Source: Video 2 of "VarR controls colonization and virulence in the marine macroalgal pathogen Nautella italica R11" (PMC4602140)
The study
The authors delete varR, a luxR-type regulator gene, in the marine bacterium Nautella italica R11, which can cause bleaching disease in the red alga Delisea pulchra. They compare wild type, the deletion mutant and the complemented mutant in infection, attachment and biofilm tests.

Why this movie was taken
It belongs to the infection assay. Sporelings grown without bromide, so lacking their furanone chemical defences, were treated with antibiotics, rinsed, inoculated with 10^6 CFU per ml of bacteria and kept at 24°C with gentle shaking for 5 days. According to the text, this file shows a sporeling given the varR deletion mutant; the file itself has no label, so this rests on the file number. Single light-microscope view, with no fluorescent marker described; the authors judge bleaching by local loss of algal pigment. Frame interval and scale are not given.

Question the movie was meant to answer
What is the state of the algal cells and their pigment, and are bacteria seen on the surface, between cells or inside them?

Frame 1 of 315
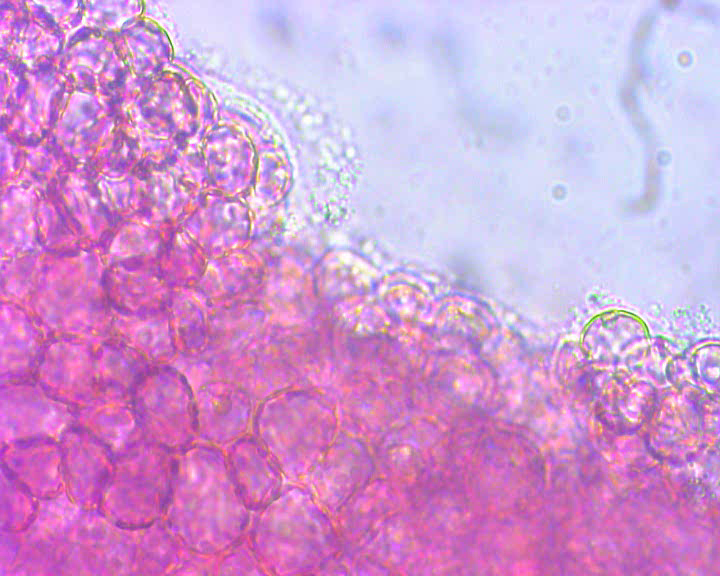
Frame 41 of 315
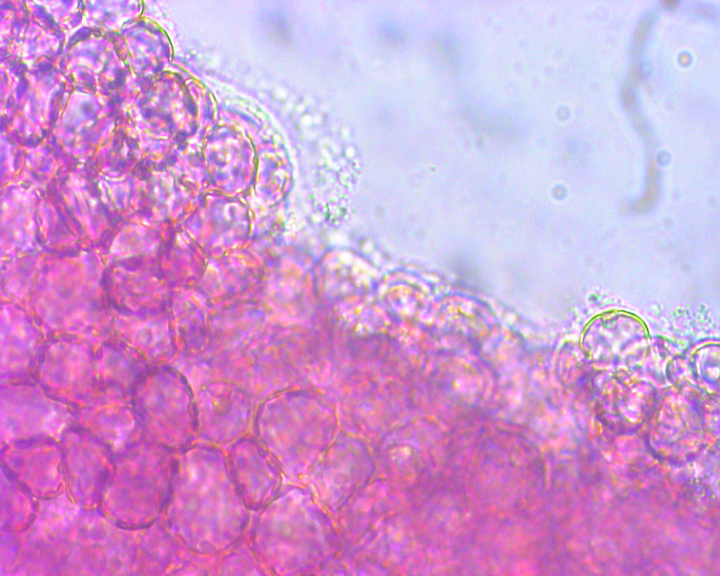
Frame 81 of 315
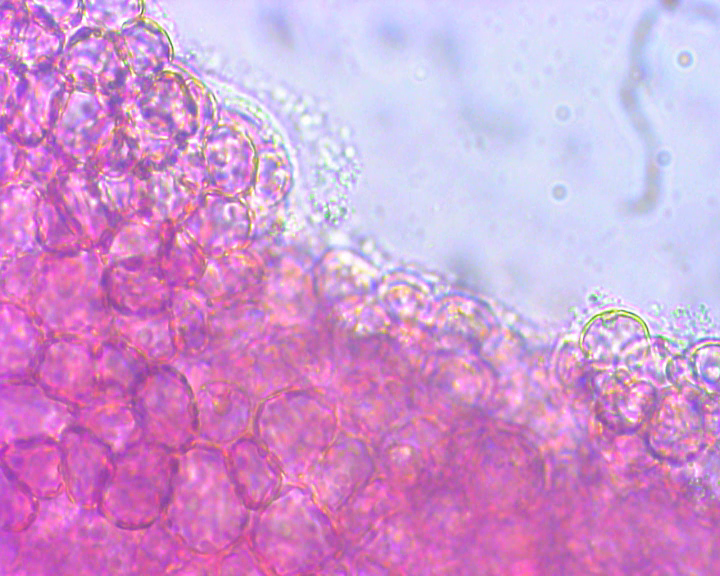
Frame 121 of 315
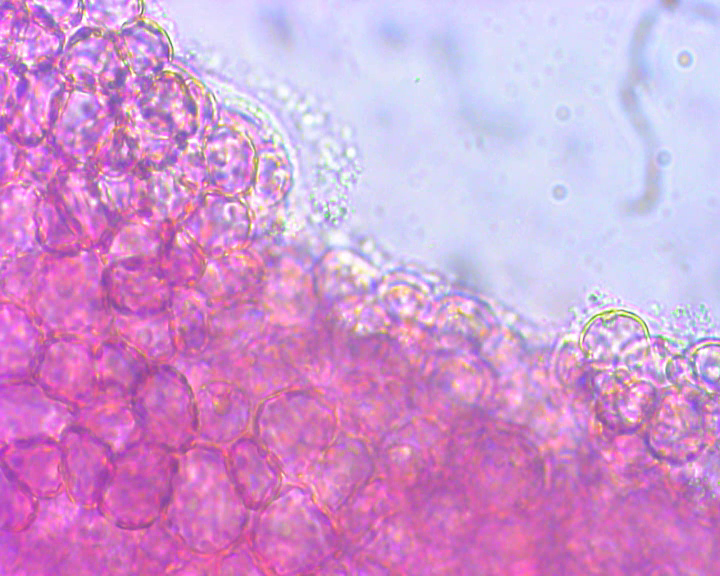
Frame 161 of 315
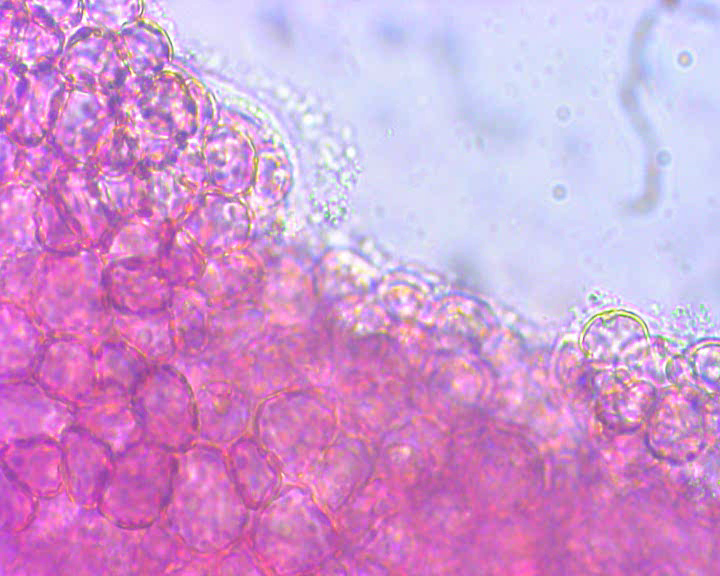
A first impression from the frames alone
Small bodies keep moving inside two adjacent cells that still have pigment, while the palest cell is quiet. Seen: in the close-ups the granule pattern inside the rounded cells of this lobe changes from one sampled frame to the next while the walls stay fixed. The movement persists from start to end, and neither cell visibly fades. Known: motile bacteria in transparent algal cells were the earlier sign of R11 invasion (PMC3230580). Inference: if these bodies are bacteria, occupation can come before pigment loss, and a strain taken to lack VarR can still enter cells. If they are plastids or floridean starch granules, the cytoplasm has become fluid, which would be an early injury sign that bleaching scores miss. The movie does not separate the two, and the strain identity rests on the file number.

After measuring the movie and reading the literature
Jittering specks inside two still-coloured seaweed cells
In one published movie of seaweed tissue given a bacterial mutant reported not to invade, 2 of 19 sampled cells hold tiny bodies that jitter in place while the cells keep their pigment, but the movie cannot tell bacteria from the cells' own granules.

What cannot be tested comes first: there is no film of uninoculated tissue, no stain and no focal stack, so what the moving bodies are, and their exact depth, stays open.

The movie shows a seaweed sporeling five days after exposure to the varR deletion mutant. The first reader saw small bodies moving inside two pigmented cells beside a quiet pale one. The pixels bear this out. After registration, 2 of 19 sampled cells contain fast fluctuation and 17, including the palest, contain none; a search without chosen cells finds large patches in the tissue only in these two. With a stricter threshold one of the two becomes marginal. The movement lasts throughout. Neither cell fades, though both are paler than inner cells. The left patch lies where two outlines overlap; the right one lies inside its wall.

The bodies jitter and do not travel. A particle in the water moves many pixels in eight frames, while the correlation peak inside the cells stays in place. Artificial spots moving one pixel per frame were recognised as directed. However, the displacement inside the cells barely exceeds the measuring floor, so slow diffusion, confinement and crowded non-swimming bacteria cannot be told apart.

The other movies sharpen the issue. Jitter occurs in 16 of 24 sampled cells with the complemented strain and 5 of 14 with wild type, falling to 11 and 2 at the stricter cut. Each strain has one field only. In the wild-type figure the invasion arrow falls, by my conversion, on a strong moving patch. In the complemented figure it points between cells and not at the jittering ones. Similar bodies may thus have been read differently; that is my inference. Activity does not track pigment significantly in any movie.

Figure 1B is this same field, which supports the strain identity. The text reports no invasion for the mutant, and the supplement does not address it. The nearest paper, PMC3230580, describes motile cells inside bleached algal cells given R11. A banana study shows that such particles can be argued to be bacteria, but only with stains and drugs.

I judge the cells' own granules likeliest (about 55%), then bacteria (30%) and overlying bodies (14%). What is seen is a real, small, ambiguous movement in two cells of one field. It does not overturn the paper's contrast between strains. Uninoculated sporelings filmed the same way, with a DNA stain, would decide it.

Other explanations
1. Bacteria inside the cells, non-swimming or crowded (about 30%). For: similar jitter at the site marked as invasion in Fig. 1A; an earlier R11 movie legend names motile cells inside algal cells; more active cells with complemented (16/24) and wild type (5/14) than here (2/19). Against: weaker than the wild-type hotspots (4.3-5.5 vs 6.9-10.0); no swimming; authors saw no invasion in any replicate. At the strict cut wild type (2/14) hardly differs from this field (1/19), so the count argument is weak for wild type.
2. Bodies above, below or between cells (about 14%, likelier for A). For: A overlaps another outline; weak activity lies just outside B; B's pattern is broad (half-width 2.97 px vs 1.96 in A), suggesting defocus. Against: B's activity stops inside its wall. Not tested: no stack.
3. Compression, drift or focus artefact (about 1%). Against: survives registration; 17 of 19 cells silent.

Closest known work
PMC3230580 (opened, passages): nearest. Video S1 legend: 'Note the motile cells inside the algal cells and the transparent colour of algae due to bleaching'. Same: moving bodies in D. pulchra cells. Differs: strain R11 without the mutation, bleached cells. What is left as new: jittering bodies in 2 of 19 cells of a varR-mutant field, in cells that keep pigment; their identity unknown. I read the legend, not that video.
PMC4602140 (source, opened): reports no invasion for the mutant.
PMC4038436 (opened): banana cells with Brownian-like micro-particles, argued to be bacteria by vital stain and insensitivity to actin drugs. Same ambiguity, different host.
PMC5489592 and PMC4904034 (opened): R11 exoproteins and R11 killing of a microalga; the passages read do not report this.
Case et al. 2011, the original invasion paper, was not opened.

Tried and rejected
Drift or focus as the cause (rejected). Directed swimming inside the cells (not found; injected 1 px/frame runs were recovered). A rule that pigmented cells are active and pale ones quiet: after registration rho of pigment with active area is -0.03 (p 0.90), 0.43 (p 0.12) and 0.36 (p 0.08) in Videos 2, 1 and 3, so not supported; in this movie the 95th-percentile fluctuation even falls with pigment (rho -0.69, p 0.001, before registration), mostly a small rise at the pale margin. In Video 3 the two cells I matched to the faded labels are quiet (0 and 4%). My earlier Video 1 count was inflated by stage shake; after registration it is 5 of 14. No diffusion constant is given because the frame interval is unknown.

